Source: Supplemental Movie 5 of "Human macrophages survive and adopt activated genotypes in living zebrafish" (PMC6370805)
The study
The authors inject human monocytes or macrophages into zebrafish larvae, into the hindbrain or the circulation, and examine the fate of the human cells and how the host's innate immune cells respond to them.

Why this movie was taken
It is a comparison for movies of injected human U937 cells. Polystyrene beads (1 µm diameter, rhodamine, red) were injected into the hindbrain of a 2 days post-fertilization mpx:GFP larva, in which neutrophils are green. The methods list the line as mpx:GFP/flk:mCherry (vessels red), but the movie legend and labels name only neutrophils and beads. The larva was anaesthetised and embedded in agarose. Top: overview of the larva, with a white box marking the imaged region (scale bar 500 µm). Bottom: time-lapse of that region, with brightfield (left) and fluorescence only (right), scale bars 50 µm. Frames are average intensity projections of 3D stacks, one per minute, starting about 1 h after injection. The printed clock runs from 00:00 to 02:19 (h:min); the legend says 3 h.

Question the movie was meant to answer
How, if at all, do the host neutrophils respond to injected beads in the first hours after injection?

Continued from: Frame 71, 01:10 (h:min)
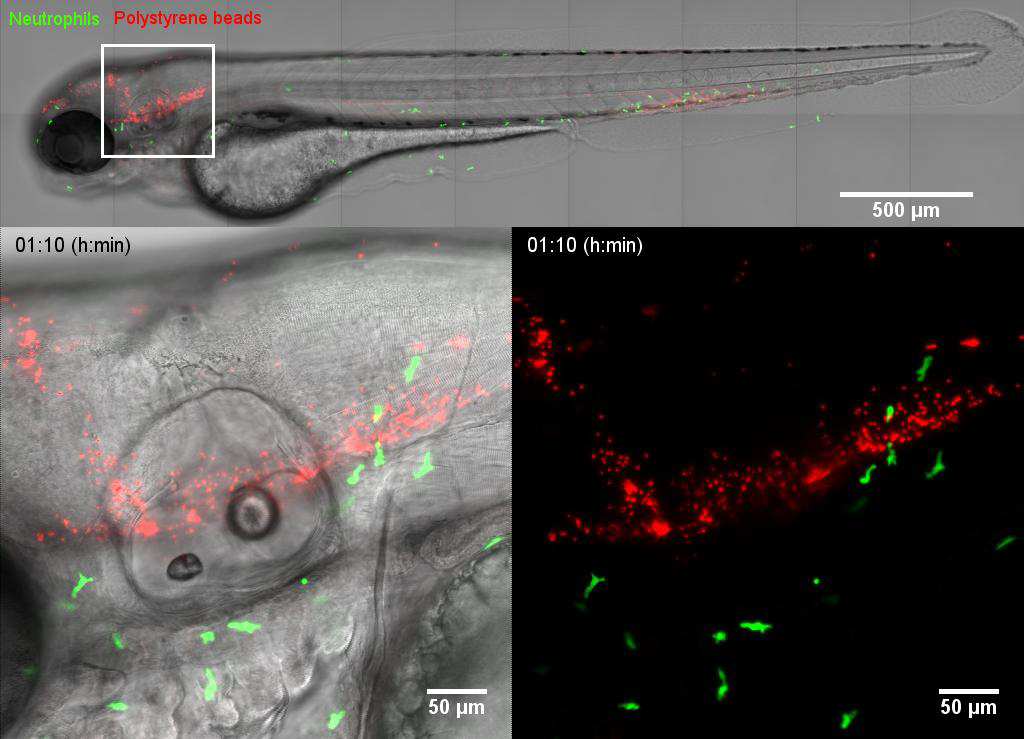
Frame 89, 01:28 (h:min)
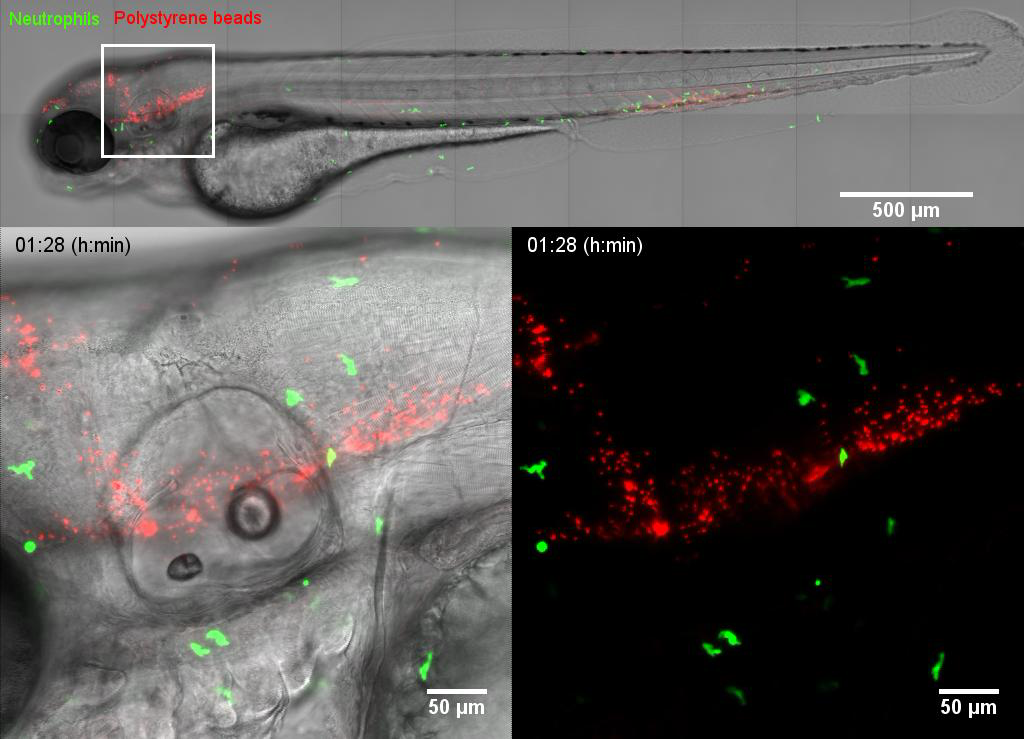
The loose group of neutrophils at the band's tailward end has dispersed, so the apparent gathering was transient. One crawled about 100 µm from the band's upper edge to near the hindbrain roof by 1:22, then turned headward. Two others left upward from the front of this bead patch, and the formerly resting round neutrophil is probably one of them. Another lies down behind the ear.

A different neutrophil, which came up from below the band at about 1:12, worked along the bead edge, passed down through the bead-poor gap before the dense streak and back, and now sits in the gap. Bead signal lies across its body, but the same signal is present when the cell is elsewhere, so this is overlap rather than visible carriage.

At the eye side, several neutrophils arrived around 1:22. One probed between bead patches and withdrew; another rounded up at the margin, perhaps pausing. The main clumps of the drifting bead row left the field tailward by about 1:20, and fainter beads follow along the same path at a similar pace, without neutrophils. In the headward patch, beads drew into more compact clumps with no neutrophil there; unlabelled macrophages could be moving them, or focus may have shifted.

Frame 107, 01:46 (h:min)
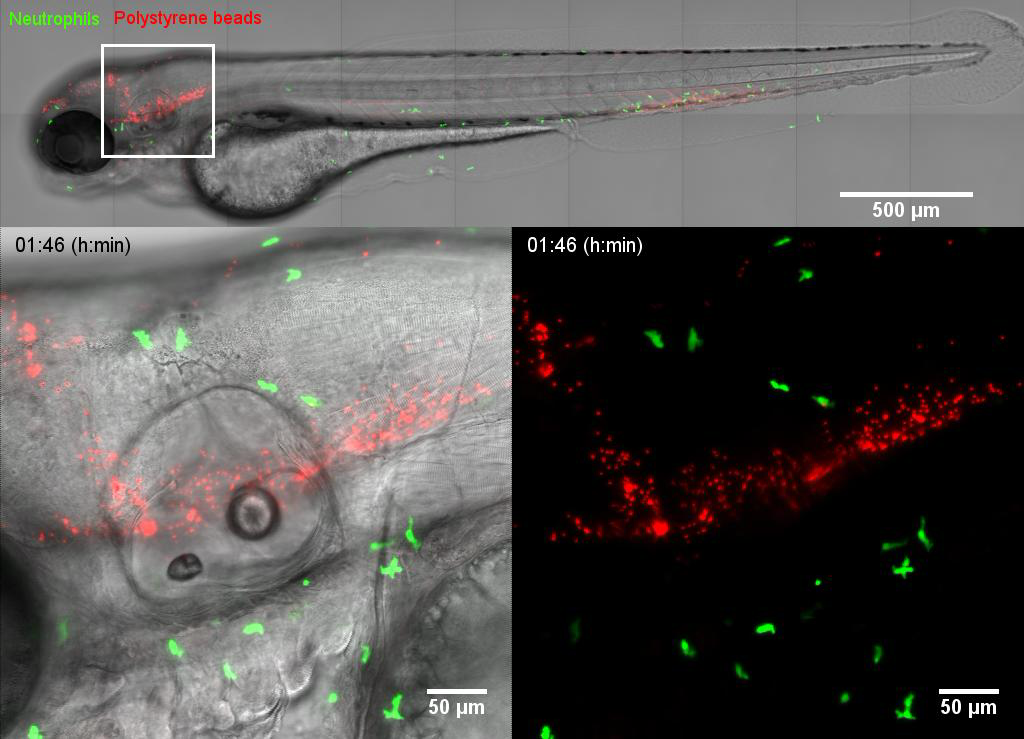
Neutrophils have shifted toward the tissue above the ear, but they bypass the beads. Five or six now lie above the ear, up from three or four a quarter of an hour ago and about one at the start, with slightly more than before below and behind it, while none overlaps the main bead band. Their number in the whole field is no higher than in the first half hour, so this is a change of place rather than a build-up. It could be ordinary patrol or a mild, diffuse response to injection; strong attraction to beads should have concentrated cells there.

The neutrophil in the gap left downward, lingered about 30 µm below until 1:34, then probably the same cell re-crossed the gap at 1:37 and climbed above the band by 1:43. No bead signal visibly travelled with it, though a bead or two would be missed.

At the eye side, the rounded neutrophil apparently stretched and crawled away downward, so it was pausing rather than dying. The trailing beads of the drifting row moved about 85 µm tailward, keeping their spacing without neutrophils, as passive transport predicts.

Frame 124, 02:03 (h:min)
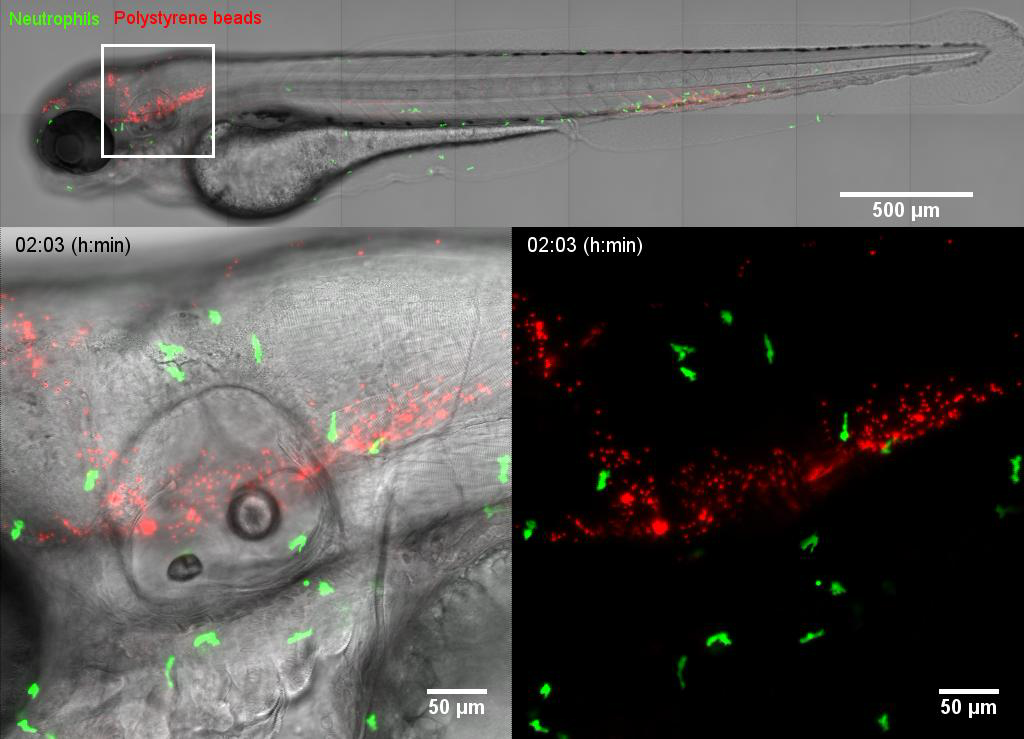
Neutrophils are visiting the beads again, so the bypassing I described at 1:46 was a lull in patrol, not avoidance. By 1:49 one cell overlapped the tailward end of the bead band and another lay at its upper edge; both sites were empty by 1:52. Another left the group above the ear headward, crawled down about 60 µm between 1:54 and 2:00, and now touches the eye-side bead margin in projection.

The gap before the dense streak remains a crossing point. An elongated neutrophil spanned it at 1:57, neutrophil signal lay just below the streak at 2:00, and now one cell stretches through the gap while another overlaps beads beside it. That overlap may be probing, uptake or different depths.

These visits look independent: the cells above the ear regrouped and spread, the trio behind the ear scattered, and no cluster built up. The main bead pattern barely changed, so any clearance by neutrophils is too small to see. Passing traffic with at most a weak local cue fits best.

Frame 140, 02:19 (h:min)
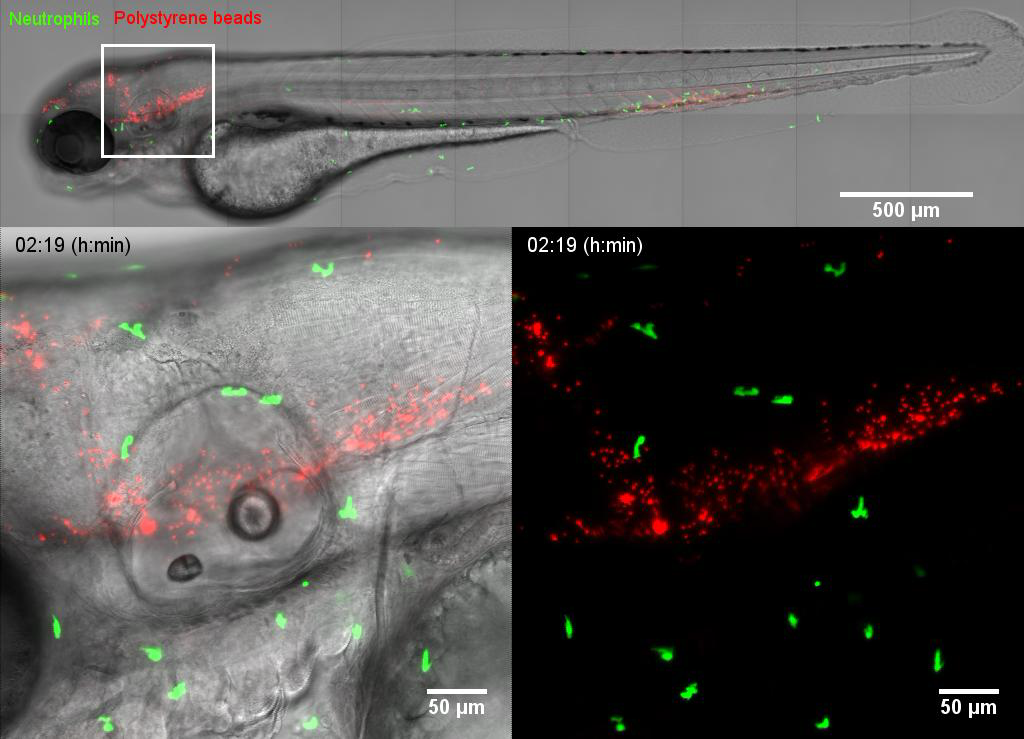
The neutrophils end the recording as they began it, visiting beads singly and leaving. The cell in the gap before the dense streak had withdrawn upward by 2:06. Its neighbour, or a cell that replaced it, overlapped the tailward bead patch at about 2:08 to 2:11, but none overlaps it now. A bead or two taken up there would be missed.

The eye-side visitor left that margin by 2:06, probably crawling about 75 µm up to rejoin the cells above the ear. From this loose group another neutrophil came down around the front of the ear from 2:11, and now lies beside the eye-side beads. Two more line up along the ear's upper rim, others have reached the hindbrain roof, and one has climbed the ear's rear margin.

More than three hours after injection, the bead pattern is almost unchanged and no cluster has formed. Neutrophils can reach the beads, so inert particles probably provide too little signal to hold or recruit them. Unlabelled macrophages could still be responding unseen.

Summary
At 2 days post-fertilization, innate cells are the larva's mobile defence. Neutrophils search tissue by crawling, and sustained attractant normally slows and gathers them. Here, mpx:GFP neutrophils patrolled mainly below and beside the ear at 00:00, with a few near the beads. They typically moved about 7 µm per minute, with bursts above 20, and one crossed the bead band with barely a pause (00:13 to 00:16). Others paused among beads, changed shape and left (00:26 to 00:37; 00:34 to 00:42). A round neutrophil rested over a bead cluster until about 00:55, put out an arm at 00:56 and crawled off by 01:07, leaving the cluster's bead signal unchanged. About six neutrophils loosely gathered at that end by 01:10, but had dispersed by 01:28. Neutrophils then became commoner above the ear, without a rise in total number, and single visits to beads continued to 02:19. About four neutrophils per frame lay within 20 µm of beads in the first 20 minutes, and one or two after 01:40. No lasting cluster formed and most beads stayed put, so inert particles probably gave too weak a signal to recruit or hold these cells.

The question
Neutrophils showed no strong or sustained response to the beads; they met them singly and mostly briefly. The movie answers this clearly for massed recruitment between about one and three hours after injection in this larva, and the study's second bead-injected larva shows no build-up either. The frames at 00:00, 00:24, 00:50, 01:28 and 02:19 show the bead band without a neutrophil crowd, while 00:26 to 00:37 shows a visit and departure. No neutrophil visibly carried beads: where the signals overlapped, the same bead signal was present without the cell. It answers only partly for a weak cue or uptake, because projection cannot separate contact from depth overlap and single beads could be missed. It cannot show the first hour, or whether patrol exceeded normal, without uninjected and mock-injected larvae.

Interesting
1. A neutrophil stayed round and still over beads for nearly an hour, then became motile as neighbours passed over it (00:50, 00:56, 01:10). Contact may have roused it, or it may simply have ended a rest. Confidence in the change is high, in the cause low. Single-slice imaging with a calcium reporter would test it.

2. Neutrophils shifted to the tissue above the ear: about one at 00:00, about six after 01:40, while the total did not rise. They may be responding to the needle wound or to diffuse inflammation, or this may be chance. The shift is clear; its cause is uncertain. Tracking several buffer-injected and uninjected larvae would test it.

3. A row of beads above the ear slid tailward from the start at about 3 to 6 µm per minute with fixed spacing. That is far slower than cerebrospinal fluid flow, estimated at about 10 µm per second in the embryo's central canal [PMC10617989]. The beads may ride on a moving strand; the Reissner fibre, which runs from the ventricles into the central canal [PMC6089837], is one guess. Confidence in the motion is high, in the support low. A labelled fibre would test it.

4. The headward beads draw into more compact clumps by 01:28 and 02:19, although the number of distinct bead spots fell only slightly. Unlabelled macrophages may be collecting them, but adhesion or a focus shift could look similar. Confidence is low. A macrophage reporter such as mpeg1, and macrophage depletion, would test it.

